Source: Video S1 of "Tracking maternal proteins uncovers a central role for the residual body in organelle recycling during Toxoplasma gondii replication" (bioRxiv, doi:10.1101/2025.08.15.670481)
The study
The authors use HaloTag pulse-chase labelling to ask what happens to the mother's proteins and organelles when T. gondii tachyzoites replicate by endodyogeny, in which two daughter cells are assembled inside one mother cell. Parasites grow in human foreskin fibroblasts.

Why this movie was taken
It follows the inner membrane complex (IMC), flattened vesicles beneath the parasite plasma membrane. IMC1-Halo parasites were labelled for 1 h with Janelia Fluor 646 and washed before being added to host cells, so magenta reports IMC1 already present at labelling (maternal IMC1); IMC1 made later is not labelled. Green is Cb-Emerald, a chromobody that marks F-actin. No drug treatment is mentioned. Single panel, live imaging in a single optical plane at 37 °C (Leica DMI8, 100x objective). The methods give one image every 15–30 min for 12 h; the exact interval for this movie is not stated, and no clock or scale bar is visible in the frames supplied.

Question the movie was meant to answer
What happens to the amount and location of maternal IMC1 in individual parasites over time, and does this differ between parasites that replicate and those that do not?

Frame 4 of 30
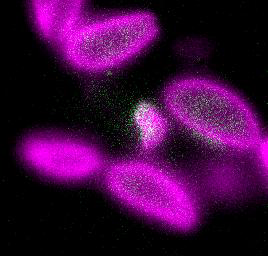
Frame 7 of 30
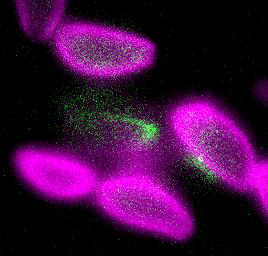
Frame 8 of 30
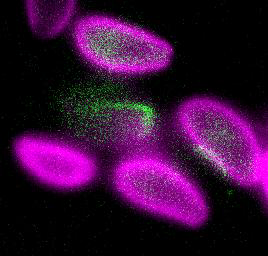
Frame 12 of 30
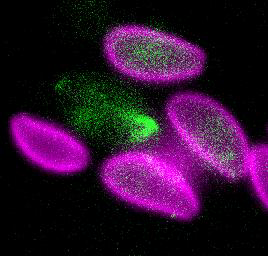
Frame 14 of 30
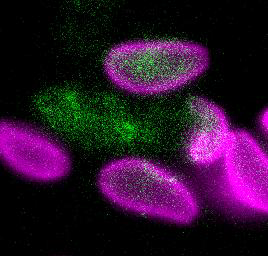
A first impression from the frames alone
Maternal IMC1 is withdrawn from the cortex as a mass and then largely lost, rather than shared between daughters. Seen: closed shells open within one or two intervals (frames 3, 13-14, 22, 25). The label compacts into a basal or flank body, then fades over several frames. No IMC1-free region beside these bodies ever shows a labelled rim. Shells that stay closed dim only slowly. Established: alveolin meshworks are very stable, and some maternal IMC membrane proteins are recycled into daughters. Inference: the old meshwork is a discarded structure whose loss is triggered by daughter emergence, not gradual turnover or dilution by half. Collection before loss suggests separate disassembly and degradation steps.

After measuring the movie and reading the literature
Old parasite skeleton collapses and mostly fades
When a Toxoplasma mother cell releases two daughters, her old labelled skeleton protein IMC1 collapses into a lump and most of its signal fades instead of being shared equally, as the source paper already reports, although that paper's overexposed images show that a faint trace does reach the daughters.

Two decisive tests cannot be run here: the movie is one optical plane, so total label cannot be counted, and nothing blocks proteolysis. Degradation is therefore inferred.

Toxoplasma builds two daughters inside the mother, each with a new inner membrane complex. The question is where the mother's IMC1, a filament protein of her cortex, goes.

The observation holds. Four of 4 shells that open gather their magenta into a compact body, at frames 3, 13-14, 22 and 25. Three of 4 give a measurable fade. In the upper cell, signal is unchanged across opening (426k to 429k, with some saturation) while peak brightness rises from 138 to 244; it then falls to about 34% in four frames. The lower body falls to about 20%, the right-hand body to near background. The clean undivided neighbour loses 0.2% per frame, so bleaching is not the cause.

Equal sharing is excluded in 3 of 4 mothers. Rim minus interior is near zero in usable frames, while an injected half-density rim reads 38-47. The right-hand cell gives only three noisy frames, and the lower cell's daughters cannot be tested.

Several measurements go the other way. The upper body stalls rather than clearing, and a wider box leaves 47%. The upper shell lost 43% before it opened. Haze hides the central cell's fade. And the rim test cannot see much below 5%: the paper's own still images show dim maternal rims on daughters (Fig 1D), clear when the channel is overexposed (Fig S11D). 'No labelled rim' therefore means none at this exposure; a small share, or crosstalk, probably reaches daughters.

The interpretation is partly supported. That most old IMC1 is set aside and not shared by halves is supported for the cells counted. The trigger, and separate disassembly and degradation steps, are untested: timing fits them but does not show them.

It is not new. The preprint states it of this very movie, plots it in Fig 5F and S7B-D, gives 14% maternal IMC1 at the two-cell stage, groups IMC1 with GAPM1a in Fig 2 and draws it in Fig 9. The nearest independent paper I opened, Ouologuem and Roos, showed de novo daughter IMC and loss of maternal IMC from the residual body, but with GAP40 recycled. What is left is a caution: 'complete disappearance' is stronger than Fig 1D, S7C and S11D. Unsaturated Z-stacks with a single-dye control, and proteasome inhibition, would settle the small share and the mechanism.

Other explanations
1. Body leaves focus. For: single plane, haze f5-12, blob f27-30, wider box keeps 47%. Against: 3 of 4 bodies fade while green beside them stays visible; paper's Z-projections lose signal too. About 10% as main cause; contributes in the central cell.
2. Photobleaching. For: closed shells dim up to 2.5%/frame. Against: about 20%/frame after collapse, with 0.2%/frame in an undivided neighbour. About 2%.
3. Equal sharing. A half-density rim would read 38-47, observed near 0 in 3 of 4 mothers. Under 2%.
4. A small share reaches the daughter cortex, together with the best explanation. For: dim rims in Fig 1D, clear rims in deliberately overexposed maternal channel S11D, and in S11C; values 14, 7, 4% roughly halve per division. Against: no rim above about 5% here, black panels at display exposure in Fig 2C; dye crosstalk or IMC1 labelled late could mimic it. About 55%.
5. Residual body retains or quenches label. For: upper plateau; S7C posterior mean about 60% at time frame 10, wide SD. Against: right-hand body falls to near background. About 10%.

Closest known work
Source preprint 10.1101/2025.08.15.670481 (passages read, figures viewed): same finding, same movie; nothing central is left as new.
PMC4134349, Ouologuem and Roos 2014 (opened, passages read), nearest independent paper: de novo daughter IMC, maternal IMC disappears from the residual body, maternal IMC1 hard to see late in emergence. Differs: follows GAP40, a membrane protein, which is recycled into daughters.
PMC13175489, Toxoplasma IMC1 function, 2026 (opened, passages read): IMC1 loads onto buds; disassembly and degradation left to future work.
PMC6744512 (not opened, search opening only): micronemes recycled from mother to daughters by F-actin.

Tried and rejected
Reading the speckle in daughters as inherited label: flat with depth, and codec noise gives part of it. Fitting the central fade: haze. Rim test on the lower cell and on several right-hand frames: too few interior pixels. S2 and S3 as direct controls: no maternal IMC1, though maternal RON2 and MIC2 remain visible after division. The literature search for IMC proteasome work returned nothing relevant.

